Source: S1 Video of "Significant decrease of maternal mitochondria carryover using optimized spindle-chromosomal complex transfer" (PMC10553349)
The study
The authors work on spindle-chromosomal complex transfer (SCCT), in which the spindle with its chromosomes is moved from one mature (metaphase II) oocyte into another whose own spindle is taken out. They test a variant called maximal residue removal (MRR), meant to limit the cytoplasm, and so the mitochondrial DNA, carried along with the spindle.

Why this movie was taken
It demonstrates the MRR-SCCT micromanipulation in mouse oocytes. In the paper's mouse model, ICR oocytes give the spindle and C57BL/6 oocytes receive it; strains are not stated for this video. Work is done on an inverted microscope with holding and biopsy micropipettes (inner diameter 15 µm for recipients, 12 µm for MRR donors), a laser to open the zona pellucida, 2.5 µm (as printed) cytochalasin B, a PVP-based mixture and HVJ-E protein for fusion. An Oosight system shows the spindle; no fluorescent marker is mentioned. The meaning of red pixels is not stated. The film is edited, with a title card and text labels; time and scale are not given.

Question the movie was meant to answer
How do the spindle, the cytoplasm around it and the oocytes behave during each manipulation?

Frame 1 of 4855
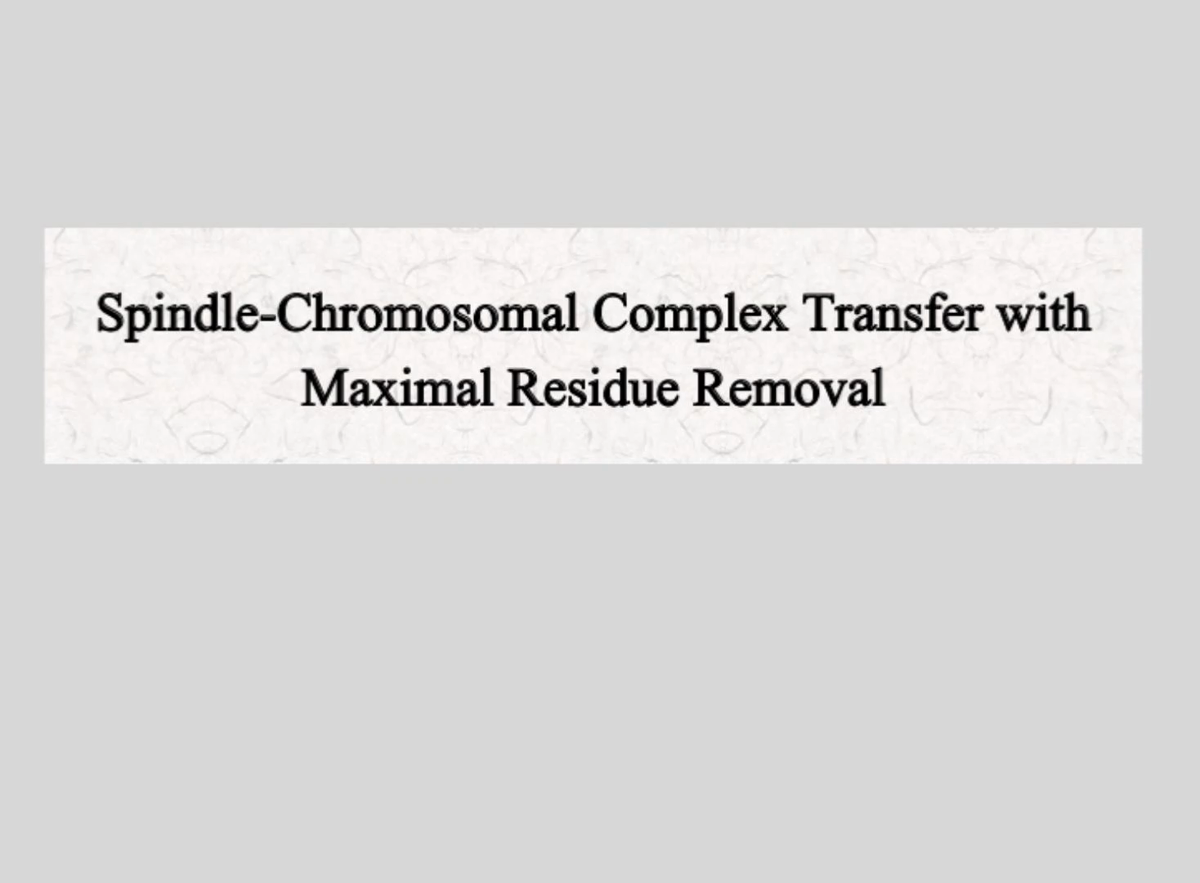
The system is the mature mouse oocyte, a large cell arrested at metaphase of meiosis II. Its chromosomes sit on a barrel-shaped microtubule spindle held near the cortex by actin, and the zona pellucida, a glycoprotein coat, surrounds the cell. High CDK1 activity, protected by cytostatic factor, normally holds this arrest until sperm-triggered calcium rises release it. Because no nuclear envelope encloses the chromosomes, the spindle is the handle by which the nuclear genome can be moved, while the mitochondria and their DNA lie in the surrounding cytoplasm. Spindle microtubules are aligned and therefore birefringent, so the Oosight's polarized light can find them without a dye.

The experiment asks whether a spindle can be drawn out with very little cytoplasm and placed in an oocyte emptied of its own spindle. Cytochalasin B should block actin assembly and soften the cortex, so that the membrane stretches and pinches off around the spindle instead of tearing. HVJ-E, inactivated Sendai virus envelope, should then fuse the two membranes.

No oocyte is visible yet: this frame is only the title card naming the maximal residue removal method, so it gives no evidence about spindle position, arrest or cell health.

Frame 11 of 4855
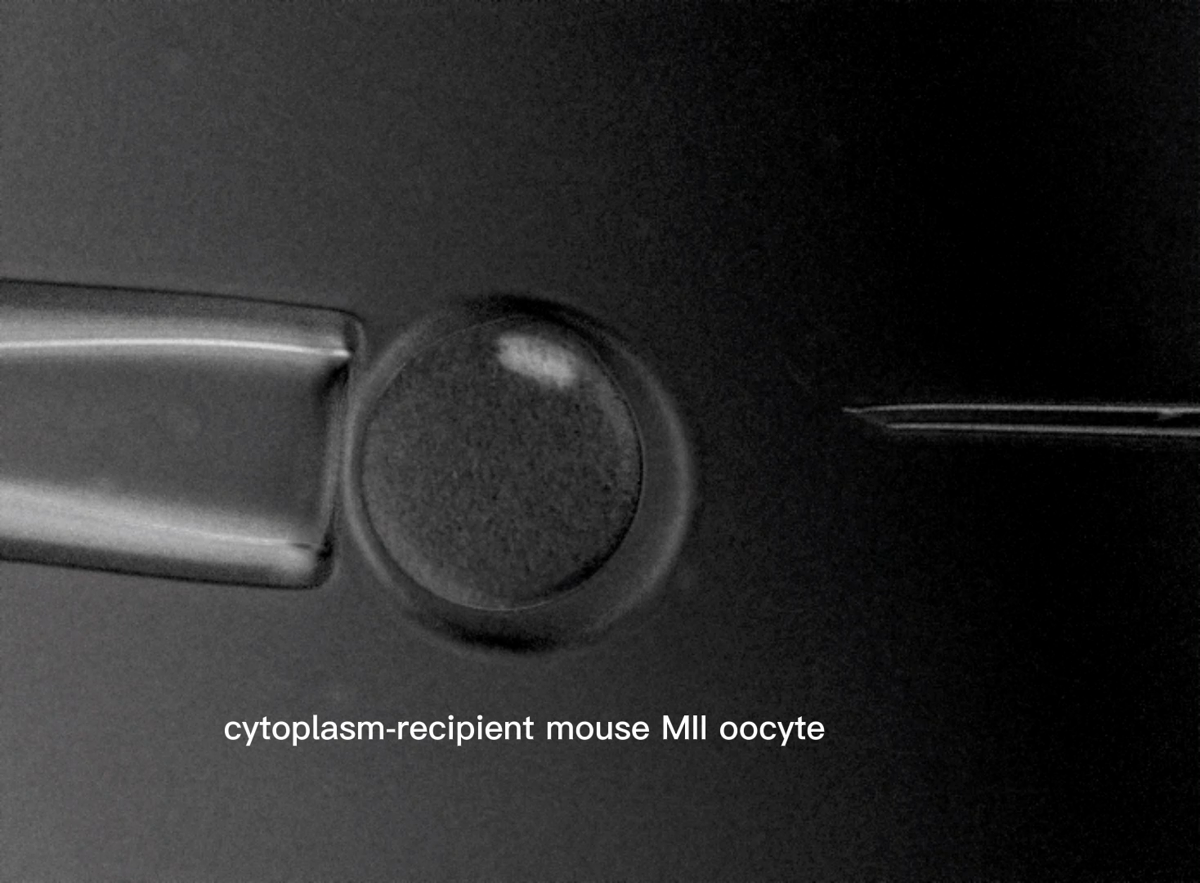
The recipient oocyte is still intact and appears to be holding its metaphase II arrest. Its spindle shows as a compact, bright oval just beneath the cortex, because its aligned microtubules are birefringent while the finely granular cytoplasm is only weakly so. The spindle lies roughly parallel to the nearby membrane. In mouse oocytes this is the usual arrested posture, kept by actin-driven cytoplasmic flow and a specialised cortical cap above the chromosomes; rotation normally follows activation. The chromosomes themselves are not resolved.

The cell is round and smooth inside its zona, with a perivitelline space that is wider on the side facing the biopsy pipette. That gap should let the zona be opened there with less risk to the membrane. The holding pipette grips only the zona, and the biopsy pipette has not touched the cell, so this is the state before enucleation. Whether cytochalasin has already softened the cortex cannot be judged until the membrane is deformed. No polar body is clear in this focal plane.

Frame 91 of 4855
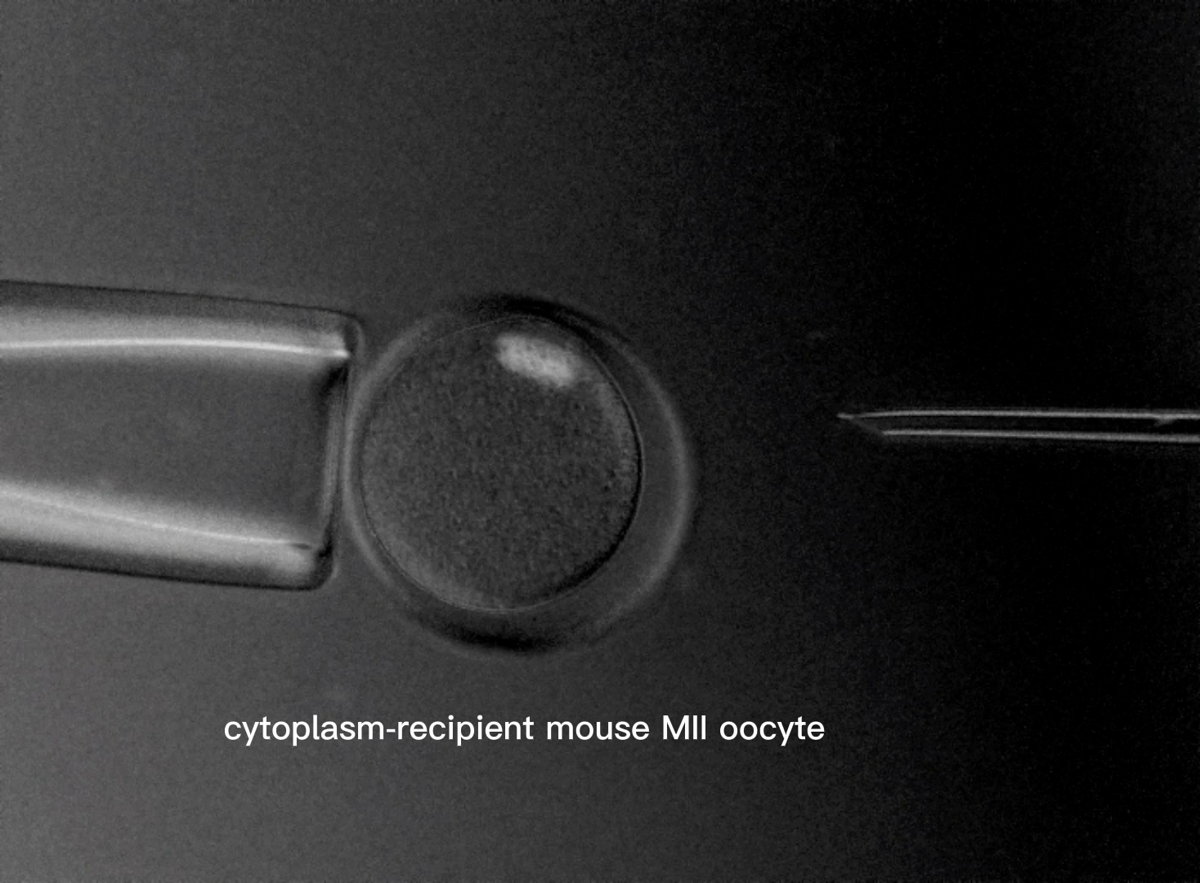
The recipient oocyte has not visibly changed: its spindle keeps the same length, position and near-parallel orientation beneath the cortex. It shows neither the elongation expected in anaphase nor the rotation that usually follows activation, so the metaphase II arrest appears to hold, though over an interval of unknown and probably short duration. The sustained birefringence means that the spindle microtubules remain aligned. In an intact spindle, turnover of individual microtubules is balanced by new growth, so a steady outline does not mean a static polymer.

The plasma membrane and cytoplasmic granules sharpen and soften only as focus shifts, so this is not cortical contraction or streaming. Neither the zona nor the membrane has been deformed by the biopsy pipette, which is still well clear of the cell, so the cortex's response to cytochalasin remains untested.

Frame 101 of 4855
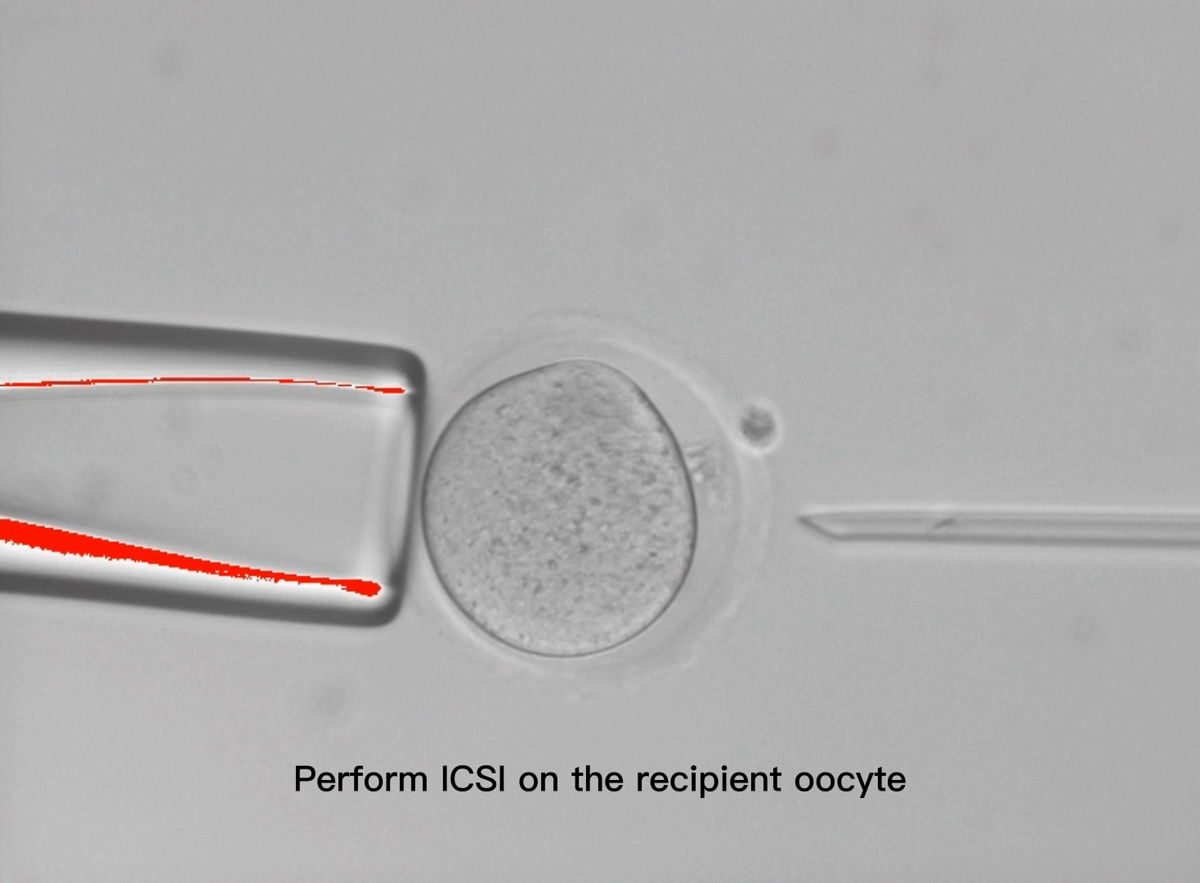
The oocyte keeps an intact membrane but is no longer a smooth circle: its cortex rises into a blunt bulge on one side, and a faintly darker, granule-poor oval lies just beneath it. That oval is probably the metaphase II spindle. In mouse MII oocytes, chromosomes near the cortex induce an actin-rich cap through Ran-GTP signalling, and the membrane over it can protrude, so bulge and spindle fit together. A resting shape or local pressure could also add to the bulge. The film has cut to a bright-background view in which the spindle has weak, dark contrast, so its dimness does not mean microtubule disassembly. This may be a different oocyte, so the bulge cannot be read as a change over time.

Small fragments in the perivitelline space may be a degenerating first polar body; in mice most first polar bodies die naturally (PMC10167372). The round body at the zona's outer edge is unidentified.

The label announces ICSI, normally sperm injection, but no sperm is discernible yet and the pipette has not touched the zona. Neither fertilization nor activation is shown.

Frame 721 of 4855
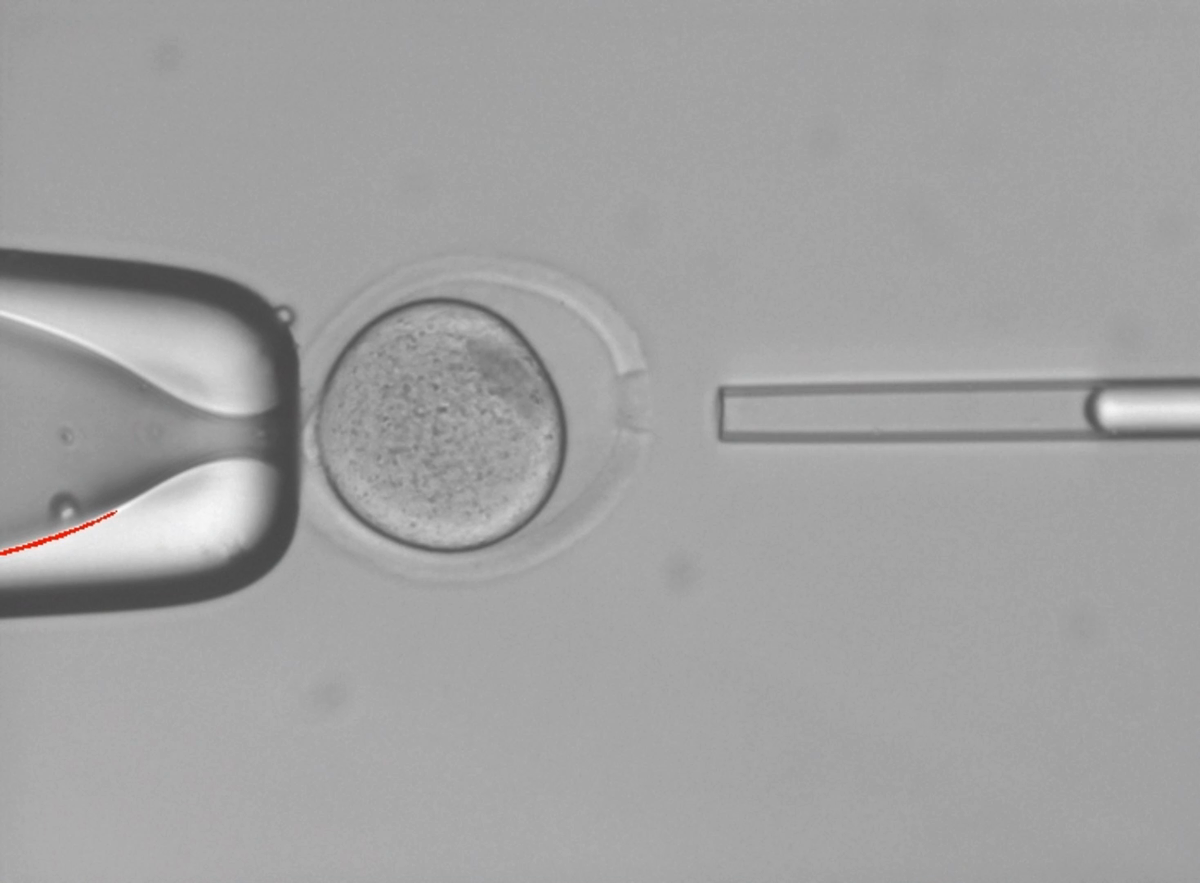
The oocyte's spindle and membrane both survive the injection labelled ICSI. Suction draws zona and cytoplasm together into the wide holding pipette as a blunt lobe. The needle first pushes the opposite oolemma into a deep funnel, which then vanishes abruptly with the needle inside the cell. The membrane has therefore stretched far before breaking, as is known for mouse oolemma. After withdrawal the lobe slides back, the cell stays teardrop-shaped and a faint track runs from the entry site. No cytoplasm visibly leaks, suggesting that the membrane resealed, normally a calcium-dependent process.

The spindle stays a compact oval beneath the bulge before, during and after the injection. It alternates between bright and dark as the polarized contrast switches, so this flicker is not assembly and disassembly. The needle passes beside it.

Small slanted bodies shuttle in the needle, probably sperm heads. Streaked material then runs down the bore into the part lying inside the cell. As the needle leaves, one small body stays in its shaft, and soon after a slender dark body shows briefly in the lobe. It could be a delivered sperm head, but it is not followed. Activation is not shown.

The film then cuts to another preparation, probably a different oocyte. Its zona has a clean gap, presumably laser-made, while the membrane beneath remains round and intact. A dark oval near the cortex is probably its spindle in the dark contrast setting. The blunt biopsy pipette has not entered.

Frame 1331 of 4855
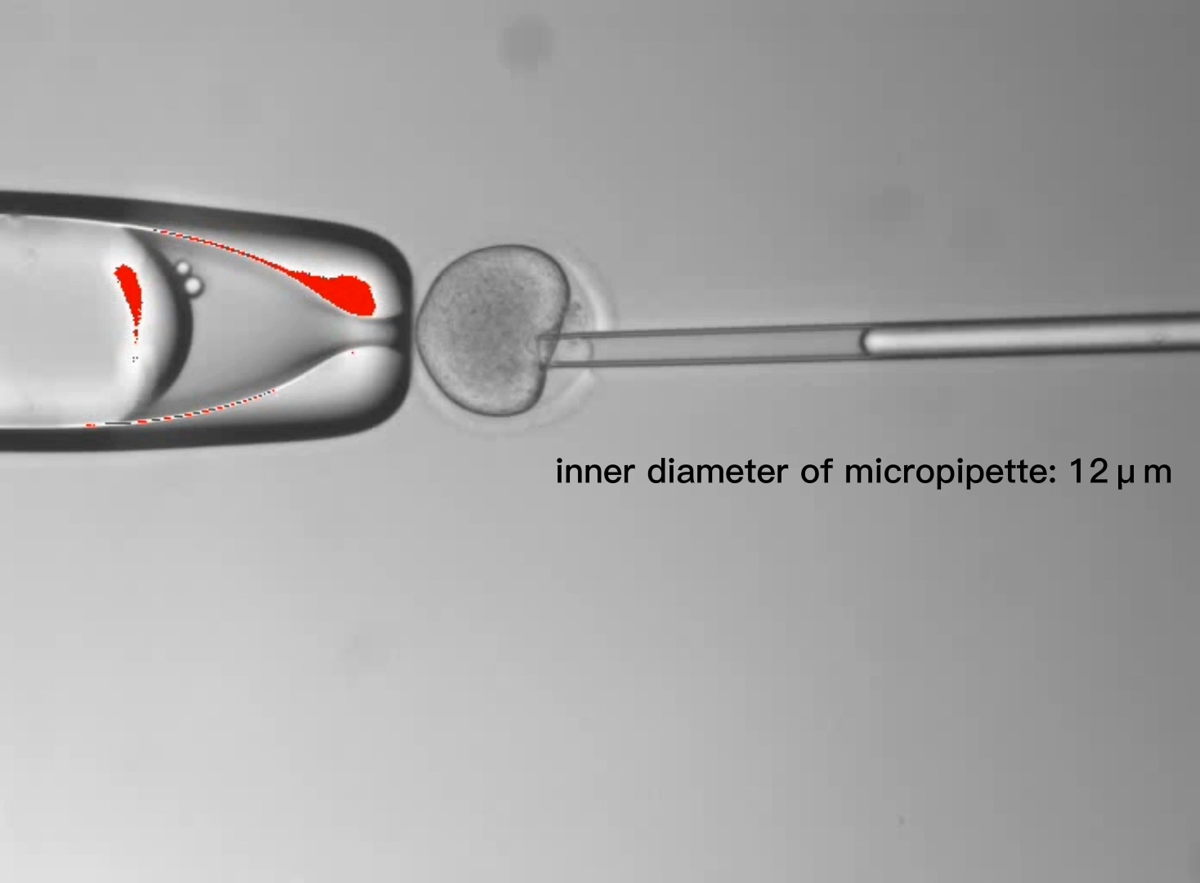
The recipient oocyte gives up its spindle without its membrane visibly bursting, and the chromosomes can be located on it. Suction draws a cortical lobe carrying the spindle into the pipette, where the aligned microtubules shine brightly. A thin line crosses the middle of the spindle at right angles to its axis, just where the metaphase plate should lie. The chromosomes therefore appear still aligned at the equator, as expected in metaphase II arrest, even while the spindle is pulled lengthwise.

The lobe then separates as a karyoplast, presumably membrane-bound, and is discarded. Cytochalasin-weakened actin probably lets the neck thin and pinch off: the oocyte is drawn to a point, rounds up at once and keeps a fine strand, which fits a stretched membrane tether. The ejected karyoplast stays sausage-shaped, consistent with weak cortical recoil or with the stiff spindle inside it. The recipient shrinks only slightly, so it keeps most of its cytoplasm and presumably its mitochondria.

The film then cuts to the labelled spindle-donor oocyte, with a bright spindle near the cortex. The narrower pipette now dents the cell into a kidney shape without visible rupture. The narrow bore should limit the cytoplasm taken, but spindle release is not yet shown.

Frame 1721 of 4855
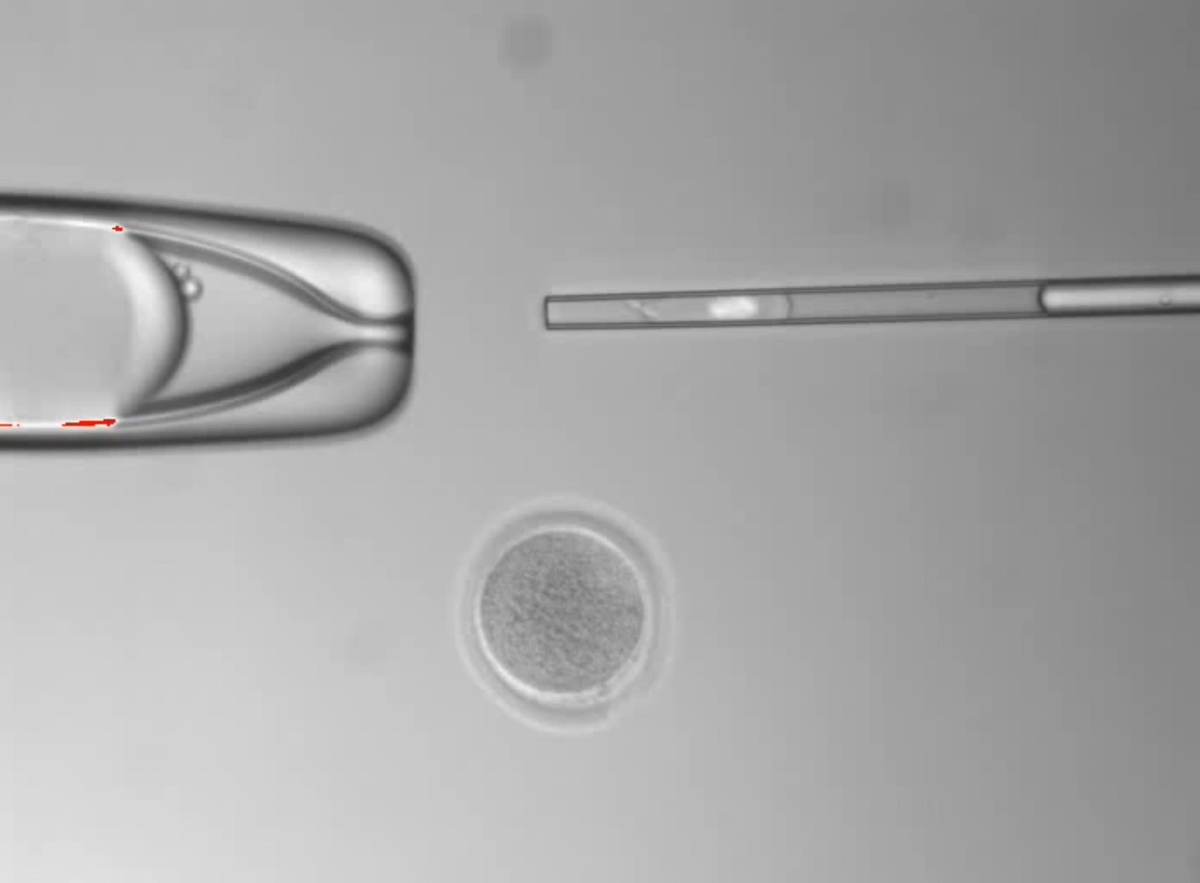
The donor oocyte gives up its spindle inside a narrow cytoplasmic lobe, and the two parts separate without visible rupture. The spindle enters first as a bright oval and stays compact along the pipette's axis, so its microtubules remain aligned through the squeeze. As the pipette withdraws, the cortex stretches into a thin neck instead of snapping back, as expected if cytochalasin has weakened actin. The pipette returns to the cell surface before coming away; how the neck closes is not resolved.

The donor rounds up once the pull ends, suggesting that membrane tension and its remaining cortex still restore shape. The round oocyte later lying free, with an apparent zona gap and no clear spindle, is probably this donor.

The karyoplast still has cytoplasm on both sides of the spindle, bounded by a curved leading edge, and a fine slanted strand behind it, probably stretched membrane. The narrow bore alone has therefore not removed all the cytoplasm, nor presumably the mitochondria in it; residue removal is not yet shown.

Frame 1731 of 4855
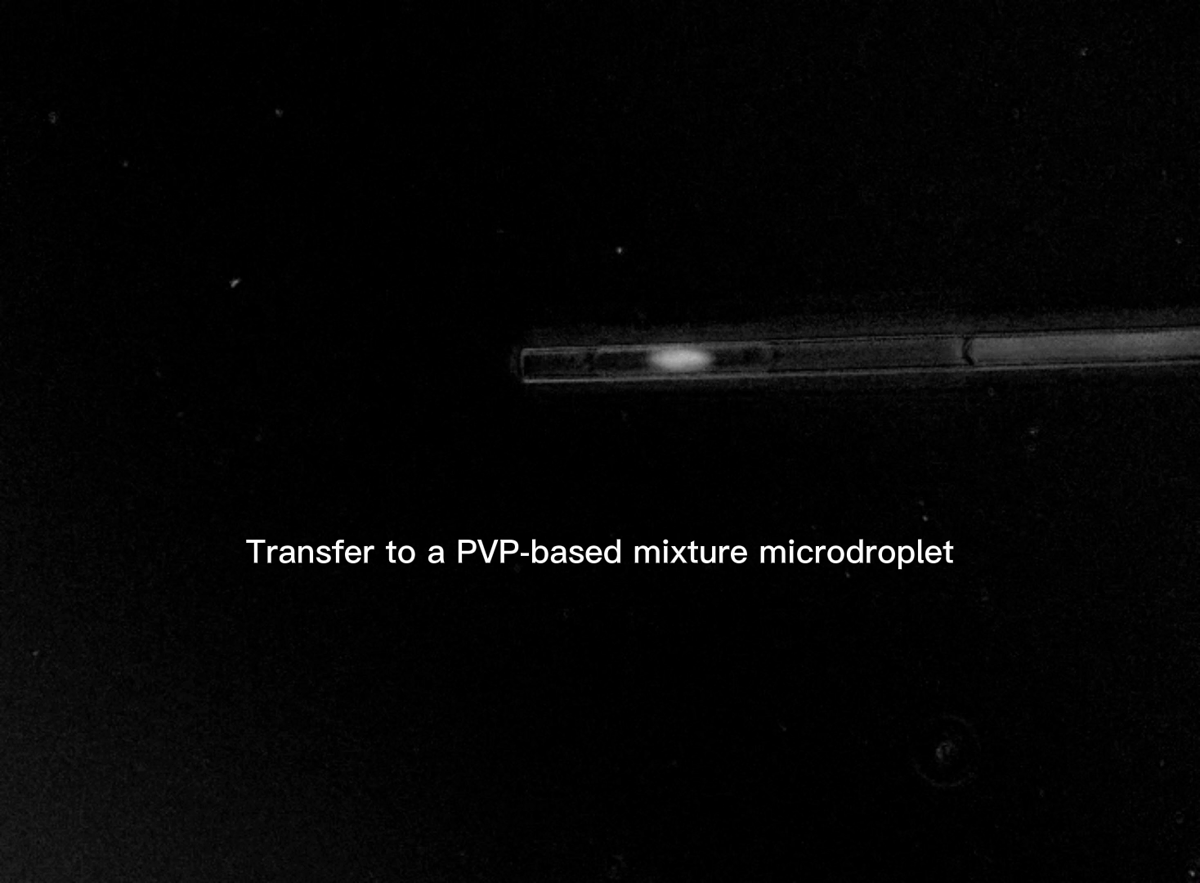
The karyoplast is still intact inside the narrow pipette, and its spindle has survived separation from the donor. The spindle remains a compact, bright oval along the pipette's axis, so its microtubules are still aligned and have not visibly depolymerised or elongated. The film has cut to a darker polarized-light view, so the greater contrast does not mean more microtubule polymer, and the elapsed time is unknown.

Faint boundaries now bracket the spindle at both ends, with similar lengths of cytoplasm on each side. This fits a piece closed by membrane, though the membrane itself is not resolved. The slanted strand behind it is no longer discernible; it may have retracted or simply lost contrast.

The label announces transfer to a PVP-based droplet. PVP is viscous and limits sticking, so it probably makes slow, controlled movement of the karyoplast easier. The cytoplasm is still carried along, so residue removal has not begun visibly.

